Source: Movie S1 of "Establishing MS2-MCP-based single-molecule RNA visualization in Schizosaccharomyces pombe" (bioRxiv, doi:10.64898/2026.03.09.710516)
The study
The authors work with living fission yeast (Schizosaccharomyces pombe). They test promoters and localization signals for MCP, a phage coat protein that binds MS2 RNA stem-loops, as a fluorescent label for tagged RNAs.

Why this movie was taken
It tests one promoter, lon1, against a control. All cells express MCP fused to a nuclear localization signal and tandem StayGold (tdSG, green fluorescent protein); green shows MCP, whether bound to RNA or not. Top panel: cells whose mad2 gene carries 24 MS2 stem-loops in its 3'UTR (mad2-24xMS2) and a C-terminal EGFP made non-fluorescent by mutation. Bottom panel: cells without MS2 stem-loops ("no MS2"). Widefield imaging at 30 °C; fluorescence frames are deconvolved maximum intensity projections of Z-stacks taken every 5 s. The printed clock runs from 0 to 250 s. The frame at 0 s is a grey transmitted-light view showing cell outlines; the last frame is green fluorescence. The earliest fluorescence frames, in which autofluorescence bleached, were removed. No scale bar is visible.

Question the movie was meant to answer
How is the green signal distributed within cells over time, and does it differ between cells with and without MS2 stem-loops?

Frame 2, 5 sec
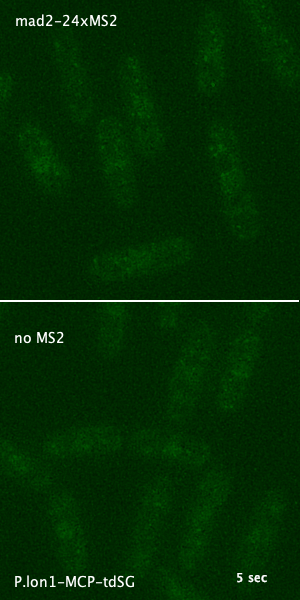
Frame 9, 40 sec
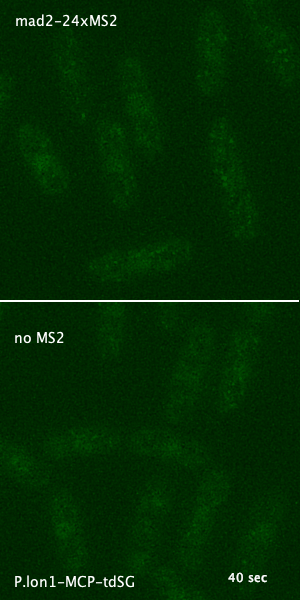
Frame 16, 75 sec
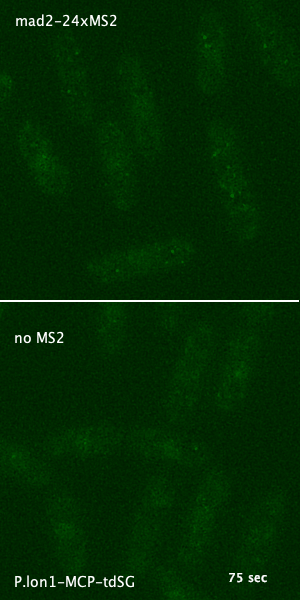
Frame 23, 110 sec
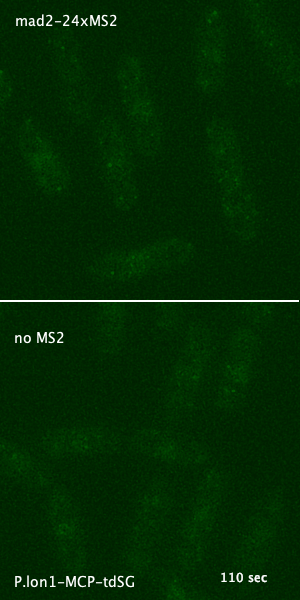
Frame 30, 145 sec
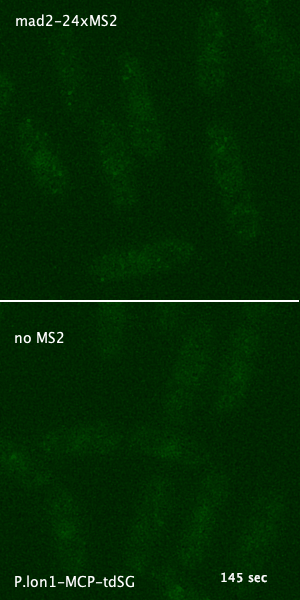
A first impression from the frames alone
Even very scarce lon1-driven MCP reveals a few mobile, MS2-dependent particles per cell. Seen: haze is barely above background and similar in both strains, yet compact spots stand out repeatedly in MS2 cells (for example 75, 200 and 225 s) and only rarely in controls. Known: 24 loops can gather many MCP dimers. Inference: these are mostly single mad2 mRNAs, and low free MCP helps them show. The same scarcity could leave many RNAs under-filled and unseen, so the visible number may be a lower bound.

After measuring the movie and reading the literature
Faint label still shows single tagged mRNAs
In one pair of yeast fields, all measured cells whose mad2 messenger RNA carries binding loops show more tiny green dots than any control cell despite a similar faint haze; the source paper already reports this and says that the loops are not fully filled.

The tests that would name each dot, FISH on the same live cells and single-copy brightness from raw stacks, could not be run. What can be tested is whether the dots depend on the stem-loops, and in this movie they do. In Movie S1, 7 of 7 tagged segments had more dots than any of 11 control segments (0.40-0.75 versus 0.02-0.24 per 2,000 pixels per frame at z>6). The difference held for three spot sizes and with noise fitted on either panel, 4.3- to 13.9-fold. It repeats in the mad3, pak1 and cdc2 movies, although single cells overlap in the pak1 pair. These are single fields per strain.

Mean haze was similar, 11.8 versus 11.4 grey levels above background, though one tighter measurement put the tagged cytoplasm slightly higher (p=0.035). Controls are not empty: 71 detections in 50 frames, a few of which recur at the same place (6 against 2.1 expected).

Some tagged-cell dots persist for 5 s near the same place, 42 links against 14.5 expected by shuffling frames. Links over larger steps exceed chance only slightly, 63 against 50 and 134 against 115. Movement is therefore plausible but not tracked.

Most dots are best read as single mad2 mRNAs. The net count, 2.38 per cell at z>4, is near the paper's 2.3 by FISH and 2.97 live, but falls to 0.62 at z>6, and the paper's FISH strain carries the mad3 promoter. Injected dots half as bright as the average strong dot are mostly missed, so a modest undercount is likely. Similar net counts for lon1, mad3 and pak1, and 3.31 for the brighter cdc2 strain, do not demand a large invisible pool, but cannot exclude one. Scarcity by itself is not the advantage: spot-to-background ratios are alike for lon1 and the far brighter cdc2, and the weaker taf2 shows no clear dots.

The source paper reports lon1 dots, their movement, their absence without MS2, their reading as single mRNAs and the unsaturated loops, with Figures 1, 3, S3 and S4, and FISH controls in 4 and S6. The journal version repeats this, and weak MCP promoters were recommended in C. elegans. All that is added here is a control false-positive rate. A lower nuclear-to-cytoplasmic ratio in tagged cells appears in 4 of 4 pairs but is significant in only 2 and not in this movie. The finding is real and ordinary.

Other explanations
1. Noise or deconvolution specks as the main cause: 0.02. Against: background 0.01-0.02, controls 0.10, MS2 0.56 at z>6; MS2 spots persist over 5 s above a shuffle null. For: they account for much of the z<5 population (9.6 control peaks per cell-frame at z>3).
2. Focus, cell state or field selection: 0.03. Background noise and mean haze match, and the excess repeats in 4 of 4 pairs; cytoplasm is slightly brighter in MS2 cells in S1. No focus measurement was made.
3. Decay fragments rather than whole mRNAs: 0.05 as main cause. FISH: 69.1% co-localized, 18.6% MS2-only, 12.4% EGFP-only; equal mean counts. The EGFP probes themselves give 0.68 false spots per control cell (Fig. S6), so EGFP-based co-localization is imperfect.
4. Clusters of several mRNAs: 0.05. Not excluded by 8-bit scaled projections; counts near FISH speak against it.
5. Leftover Y66L EGFP fluorescence: below 0.01; the no-MCP strain in Fig. 3B is dark.
6. 'Low free MCP helps them show': only partly. Spot/background ratios are similar for lon1 and for cdc2.short, whose mean signal in Fig. 1E is roughly ten times higher, while the weaker taf2 shows no clear dots and the stronger pts1 and above fail.

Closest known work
PMC13380965 (opened): journal version of the source paper; same lon1 dots, same control and same non-saturation statement. PMC10936773 (opened): C. elegans; same principle that low MCP from a weak promoter is key to seeing cytoplasmic MS2 mRNAs; differs in organism, no NLS, NMD-deficient background. PMC13061047 (not opened): preprint version 1. PMC6913125 (abstract only): split sfGFP against free-MCP background. Left as new: only a lon1 count with a measured control false-positive rate, a small addition.

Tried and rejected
Equal spot frequency (the stated refuter): rejected on projections in S1 in 6 of 6 detector settings; raw stacks unavailable. Full tracking: rejected, since only a small excess of links over a shuffle null exists. Counting dim RNAs at z>3: rejected, control peaks dominate. Noise-fit bias from the control panel: tested by refitting on the MS2 panel; the contrast stays. Literature searches for MCP titration and MS2 decay fragments returned no open paper showing the nuclear/cytoplasmic shift; limited search.

